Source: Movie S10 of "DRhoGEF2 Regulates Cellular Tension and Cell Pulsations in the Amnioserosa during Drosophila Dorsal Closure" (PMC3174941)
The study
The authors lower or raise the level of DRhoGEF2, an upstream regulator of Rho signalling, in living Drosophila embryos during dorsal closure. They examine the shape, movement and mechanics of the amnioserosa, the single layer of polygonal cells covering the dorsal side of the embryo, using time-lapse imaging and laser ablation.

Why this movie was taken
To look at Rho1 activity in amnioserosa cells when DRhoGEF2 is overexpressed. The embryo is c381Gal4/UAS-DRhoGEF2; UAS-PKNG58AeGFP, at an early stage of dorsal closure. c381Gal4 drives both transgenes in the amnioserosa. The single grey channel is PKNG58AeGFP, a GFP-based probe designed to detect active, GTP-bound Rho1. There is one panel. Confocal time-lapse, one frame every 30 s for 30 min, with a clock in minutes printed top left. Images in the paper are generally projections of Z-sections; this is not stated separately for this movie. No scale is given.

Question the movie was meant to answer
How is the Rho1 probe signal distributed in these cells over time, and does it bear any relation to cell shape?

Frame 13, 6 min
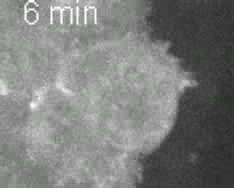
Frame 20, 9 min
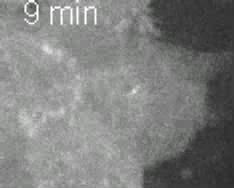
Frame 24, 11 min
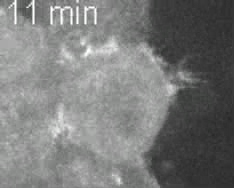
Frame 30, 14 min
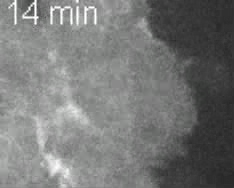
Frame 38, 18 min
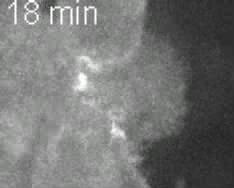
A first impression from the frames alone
Whole-cell cycle resembling a giant bleb: a smooth dome inflates without foci, Rho1 foci break out across it, then it collapses. Seen: the cell repeatedly becomes a smooth, convex, rimmed disc with few foci (frames 14, 25, 35, 44, 53, 62). At 25-26 min and again at 29-30 min the disc starts as a small bright area inside a paler skirt and widens. Within about a minute many foci cover the rounded area (most clearly frames 46 and 55); after several discs they draw into clumps and the smooth disc is lost. Known: in blebbing cultured cells the membrane expands with little cortex, then Rho activity and actomyosin return and retract it. Inference: the apical face may pass through a bleb-like cycle at cell scale, with Rho1 returning to an inflated, cortex-poor surface. This would explain why foci follow the smooth stage rather than shrinkage of the outline. A focal shift or a rising nucleus could also make a disc.

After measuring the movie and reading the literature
Edge cell swells smoothly before Rho1 spots appear
In one amnioserosa cell of an embryo with extra DRhoGEF2, a smooth rounded stage with almost no Rho1 probe spots was followed within about a minute by a burst of spots in 5 of 5 measured cycles, about 5 minutes apart; whether the rounded stage is an outward bulge like a bleb is untested.

Amnioserosa cells pulse: their apical faces shrink and relax every few minutes. This movie follows a probe for active Rho1 in cells with extra DRhoGEF2, centred on one cell at the tissue edge. First, what cannot be tested here: there is no side view of this cell, no membrane or actin marker, and no inhibitor. Loss of cortex, the core of the bleb idea, is therefore untested.

The cycle itself is seen. The cell becomes a smooth, rimmed disc near frames 14, 25, 35, 44, 53 and 62. Foci are nearly absent from its centre at those stages, then burst out at about frames 16, 26, 36, 47 and 55, covering up to 7.6% of the area, clump and fade. In 5 of 5 measured bursts they follow a disc within about a minute. In 2 of 6 discs the disc clearly starts small and bright and widens with a rim, once from 65 to 101 px in a minute.

Several measurements go the other way. A wider foci measure that includes rim and neighbours is not zero at every disc, and whole-region lag tests are not significant. The visible edge draws in as the disc grows. Some neighbours form discs at the same time, though another does so when this cell is collapsed and the left neighbour's level hardly changes, so a focus shift is unlikely but not excluded.

A cap widening to a ring suggests a rising dome; this is inference. Movie S9, with the same overexpression and a myosin marker, shows over 24 pulses that myosin is low at large junctional area and most spotty at small area. In one film strip it fills inward from the rim; the averaged rim excess is small and may include cadherin bleed-through. That low-myosin stage falls at the largest area, whereas the disc here falls at the smallest outline, so the two may differ in phase. Side views of one cell in Fig. 6B' show deep, V-shaped myosin becoming shallower, but orientation is unlabelled. Wild-type S7 gave no usable pulses.

The dome is likely, about 60%; a bleb-like cycle about 20%. Ordinary pulsed contraction, or rounding and squeezing, may suffice. The source paper prints the sequence in Fig. 7B, gives a 4 min period, and describes cell-wide then central myosin. What is left as new is the smooth stage before the foci, in one cell, and the possible dome. The literature search was short. A fast Z-stack with membrane, actin and Rho1 markers would decide it.

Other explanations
1. Ordinary pulsed apical contraction, nothing bleb-specific (about 50% as a sufficient account; overlaps with the dome). For: the paper's own period and myosin sequence; S9 area-myosin r -0.75 with myosin leading by 30 s, 42 tracks. Against: does not by itself give the small cap widening to a ring.
2. Whole-cell rounding, or squeezing by contracting neighbours (about 25%; also overlaps with the dome). For: outline smallest at the disc; neighbours show foci or clumps at some disc frames (14, 42). Not tested cell by cell.
3. Whole-field focus shift (about 8%). For: a lower neighbour is also a disc near frames 25-27 and a left neighbour near 53-54; the field blurs late. Against: the left-neighbour level changes little as the disc appears (65.7, 63.2, 67.6 at frames 60-62); the upper cell is a disc at 37-39 while this one is collapsed. The debris-spot focus control failed.
4. Nucleus or cytoplasm rising without the surface (about 10%). For: diffuse probe; steady round body in Fig. 7A. Against: rim reaches the free cell edge, foci later lie over the same area.
5. Bleaching, saturation or repeated frames (<3%): steady dimming cannot give five cycles, and no duplicate frames were found.

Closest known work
Nearest opened: PMC3174941 (source, opened). Same: the cycle in stills, a probe period, cell-wide myosin then central spots. Left as new: the smooth stage preceding foci in 5 of 5 bursts of one cell, and a possible out-of-plane dome.
PMC4656187 (opened by keyword search only): amnioserosa medial myosin pulses and area changes on thin surfaces through the apices. Same: medial pulses. Differs: myosin and in-layer shape; no match for dome, bulge or bleb in the search.
PMC4718732 (abstract opening only, not opened): overactive amnioserosa actomyosin in Crumbs mutants.
PMC4632591 (abstract opening only, not opened): model of bleb retraction by a regrown cortex.
PMC7817837 (abstract opening only, not opened): cytoplasm and calcium in expanding and retracting blebs.
Rho return on blebs in cultured cells is recalled from memory; search 27 did not return that paper.

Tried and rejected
Edge sharpness and roughness: no clear cycle. Whole-region foci measure: some signal at discs, replaced by a central circle. Whole-region lag tests: not significant, p 0.06-0.39. Debris spot as focus control: tracking unreliable. First tracking script gave no output and was replaced. Wild-type comparison in S7: 2 tracks, 0 pulses. Fig. 6 could be viewed but not measured.

